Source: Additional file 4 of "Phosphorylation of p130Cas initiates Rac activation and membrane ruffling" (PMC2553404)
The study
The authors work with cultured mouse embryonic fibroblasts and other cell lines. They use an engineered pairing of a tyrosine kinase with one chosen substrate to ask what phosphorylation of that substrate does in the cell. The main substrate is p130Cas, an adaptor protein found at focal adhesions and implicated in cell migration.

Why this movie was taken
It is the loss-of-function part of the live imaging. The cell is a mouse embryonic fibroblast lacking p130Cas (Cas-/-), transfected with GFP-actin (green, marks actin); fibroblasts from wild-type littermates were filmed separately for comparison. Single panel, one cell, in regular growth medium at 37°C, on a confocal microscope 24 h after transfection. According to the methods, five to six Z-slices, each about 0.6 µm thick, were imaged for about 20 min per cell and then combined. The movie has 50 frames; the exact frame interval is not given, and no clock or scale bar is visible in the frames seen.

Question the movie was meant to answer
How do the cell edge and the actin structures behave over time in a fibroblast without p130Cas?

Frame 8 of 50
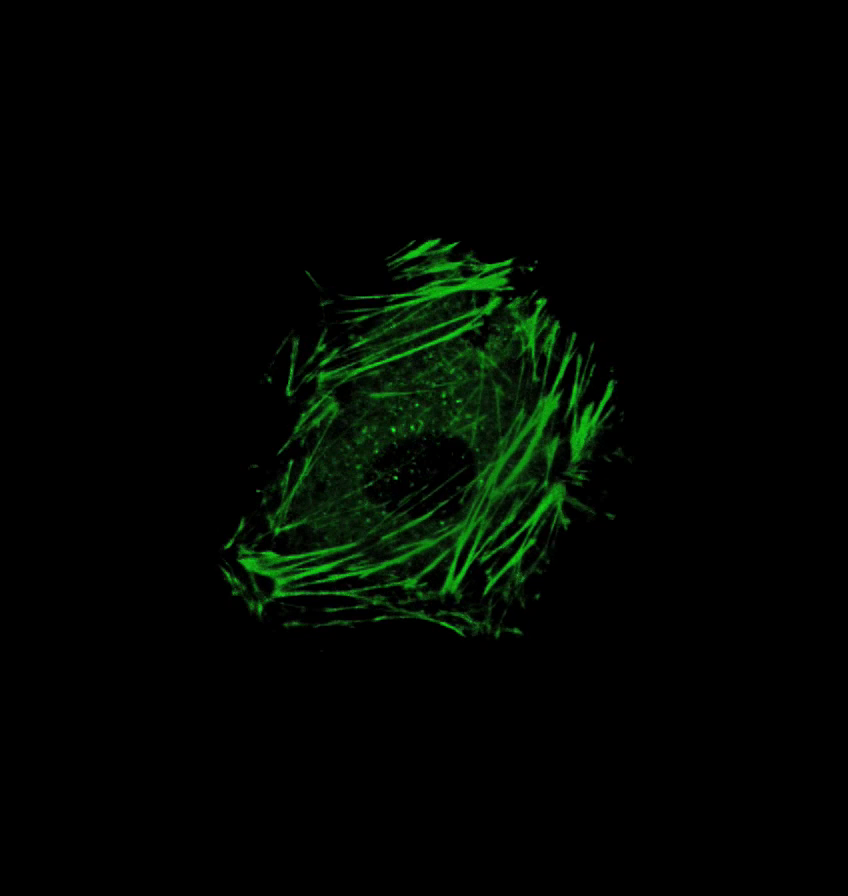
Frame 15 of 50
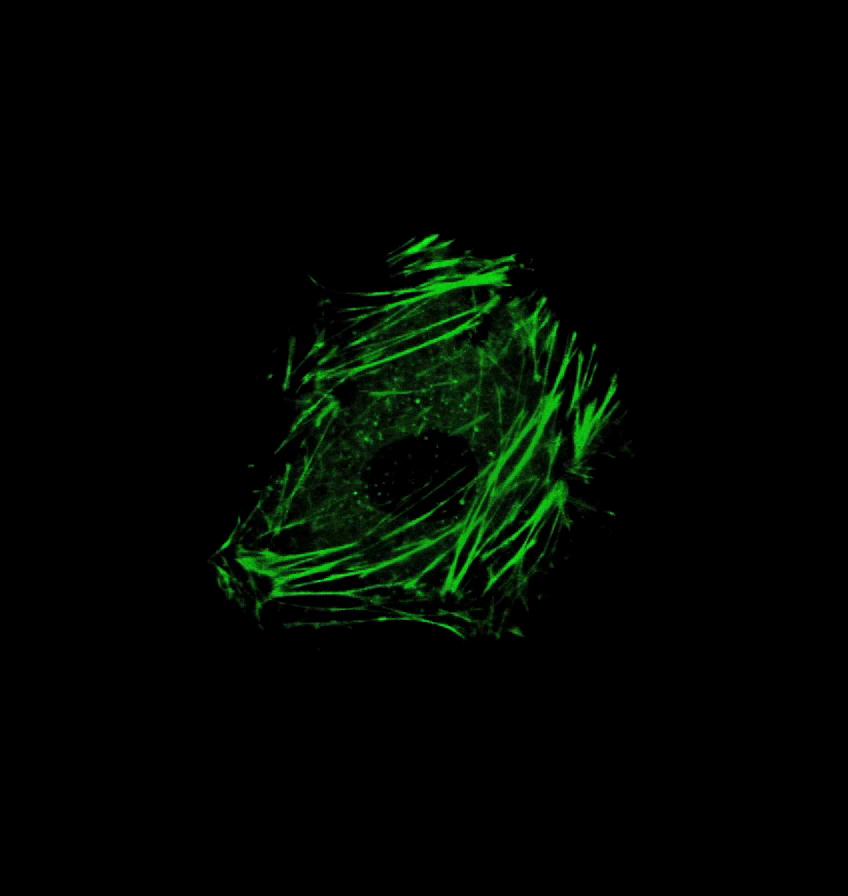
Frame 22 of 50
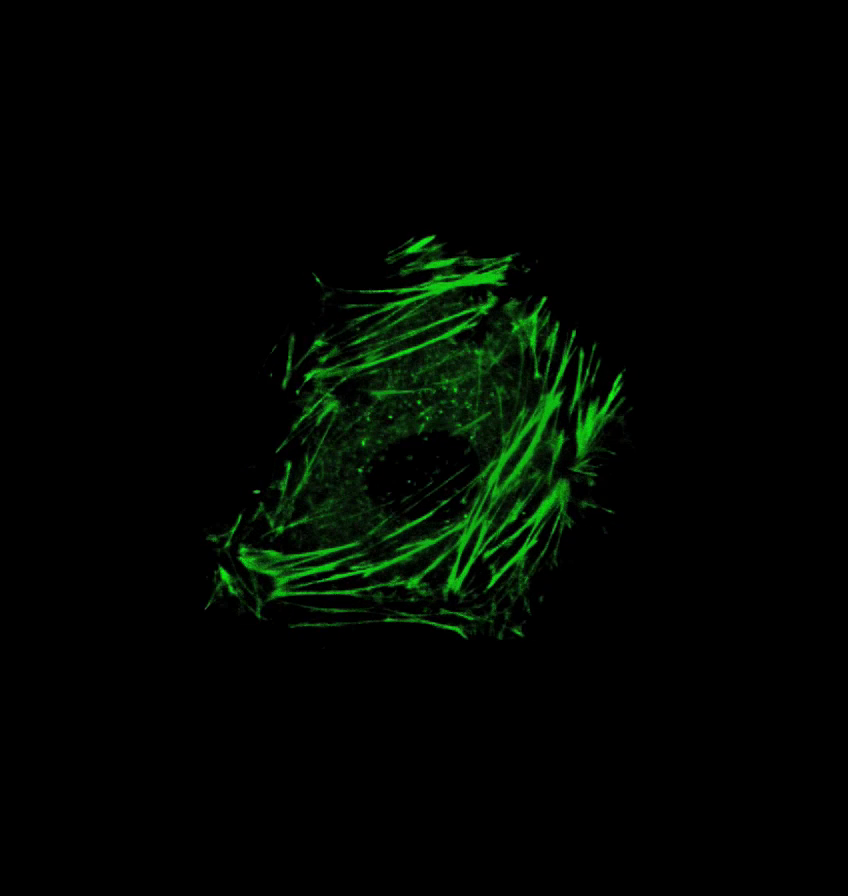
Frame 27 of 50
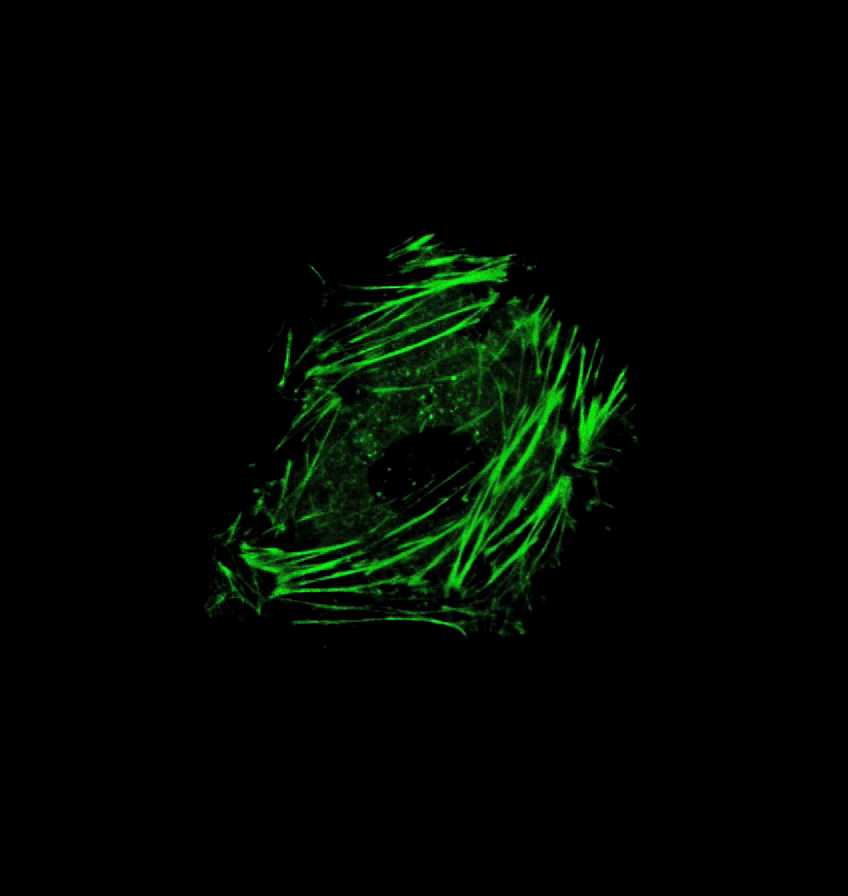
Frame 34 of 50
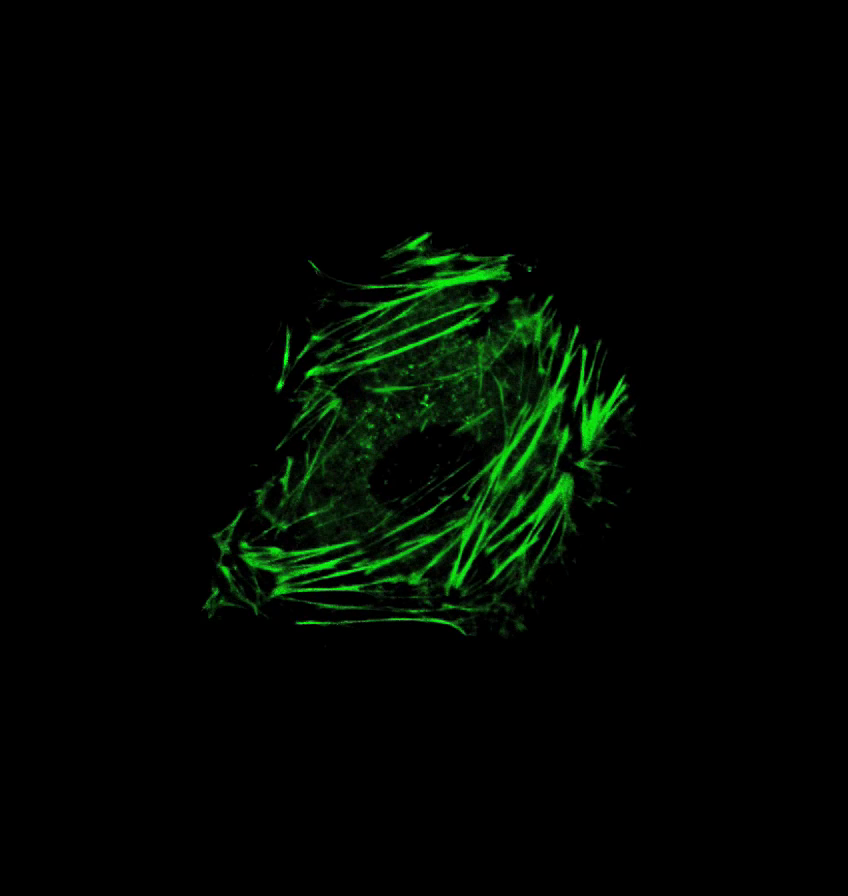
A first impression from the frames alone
The inner end of a peripheral bundle forms a lasting knob that later joins two bundles. Seen: the star's inward-pointing tail ends bluntly in frame 1. From about frame 5 it carries a small bright foot, which stays in nearly the same place. At about frames 33–38 a thin strand leads from the foot toward the thick stress fibre beside it, and by 40–50 the foot is the apex of a V whose arms run to two outer bundles. The notes do not describe it. Inference: the foot may be a small adhesion or an actomyosin node at the inner end of a bundle that captures its neighbour, so that separate peripheral bundles become one load-bearing unit. The foot's stability while the star changes favours an anchored site.

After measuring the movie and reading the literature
Actin cable end thickens, meets neighbour, forms V
In one fibroblast lacking p130Cas, the blunt inner end of one short actin cable grew a lasting bright knob that drifted until it met the next cable in a V, which looks like known joining of actin cables, although this movie cannot show whether they are truly attached or carry force.

What this movie cannot test comes first: attachment, adhesion and load would need single Z-slices, paxillin or myosin labels, and laser cutting. The one mechanical sign that could be measured, a kink in the neighbour at contact, came out against: its two segments differ by 0-5 degrees to frame 42 and 6.7 degrees by frame 50.

What is seen is one event in one p130Cas-null cell. Short actin bundles line the margin, and the inner tail of a star-shaped structure ends bluntly in frame 1. A foot appears at its tip by frames 4-5 and is followed to frame 50. It brightens from 108 to 177 grey levels. Of nine other bundle ends or spots, seven stayed within x0.98-1.08, but one rose x1.36 and one x2.36, so the gain is local without being unique.

The gap from tail to the thin bundle beside it falls from 12.9 to 6.0 pixels, while the next pair at that row keeps its spacing from frame 5; at another row the next pair narrows from 19.4 to 15.7. The foot-to-neighbour bridge is 88-132 grey levels in 11 of 13 frames 32-44, but falls to 28-72 afterwards as measured. A strand towards the thick stress fibre is clearest in frames 35-41. By the end the foot is the apex of a V.

The first reading needs three corrections. The foot moves about 13 pixels right and 7 up while outside debris hardly moves, so it is not a fixed site. The V arm is the thin neighbour, not the thick fibre. The two bundles were already cross-linked nearer their outer ends.

A count across the right margin found 8 of 48 tracked row-pairs closing to about half or less, 7 by track merging or swapping. The same count failed in the other four movies, where by eye 0 of 4 showed a clear repeat. One related inverted V forms at an outer tip in the same cell.

The passages read in the source paper describe only a static membrane, and Figures 2-4 show fixed SYF-derived cells. The nearest known work reports fusion of actin arcs at contact points; another reports bundles sharing adhesions. What remains new is the geometry of a single example. Ordinary bundle joining is the best reading, at about 60%; cause and any role of p130Cas are untested.

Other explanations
1. Sliding focal adhesion at the inner end of a short fibre, to which bundle 2 attaches: about 20%. For: lasting bright blunt end; sliding adhesions are described where p130Cas signalling is defective. Against: a fixed anchor is contradicted; no adhesion label. 2. Overlap at different heights, or passive convergence as the cell deforms, without attachment: about 15%. For: Z-slices combined, no clear kink, local spacing changes elsewhere too. Against: foot brightens before contact and a bridge appears, though neither excludes it. 3. Vesicle or actin punctum: under 3%; followed 47 of 47 frames at the tail end. 4. Drift, focus or display scaling: under 3%; 7 of 9 other ends keep their brightness and debris is still.

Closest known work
Nearest: PMC4714978 (Tojkander 2015, passages opened): in GFP-actin U2OS cells transverse arcs fuse, often starting at connections with dorsal fibres; in Rif-TN cells dorsal fibres occasionally bend or fuse with dorsal fibres from the opposite side. Same: bundles joining at contact points. Differs: arcs in flow or opposed fibres. LEFT AS NEW: only the geometry of 1 example, a brightening, moving knob at an inner bundle end meeting a near-parallel neighbour. PMC7877910 (passages opened): new cortical fibres may attach to adhesions already serving other bundles, or to the existing mesh; differs by de novo assembly and adhesion label. PMC5017290 (review, passages opened): connected, tension-redistributing network. PMC2956669 (passages opened): p130Cas-signalling-deficient cells have long-lived, often sliding adhesions; no bundle joining in passages read.

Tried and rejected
Uniform drift as the cause of gap closure: next gap unchanged at y=368, though it falls at y=355. Fixed substrate anchoring: foot moves about 13 px against near-still debris. Kink of bundle 2 as a sign of tension: came out negative until the last frames. Bridge control 9 px up the tail: 7-29 over frames 32-40 but 40-78 by 44-50, so not usable late. Ridge tracks at y=385 and 390 jumped between bundles and were discarded. Uniqueness of brightening: 2 of 9 controls also rose, 1 by more than the foot. Gap-closure count across movies: dominated by track swaps, so no rate is claimed. Second inner knob at x505,y385: lasting, no clear joining, no brightening.

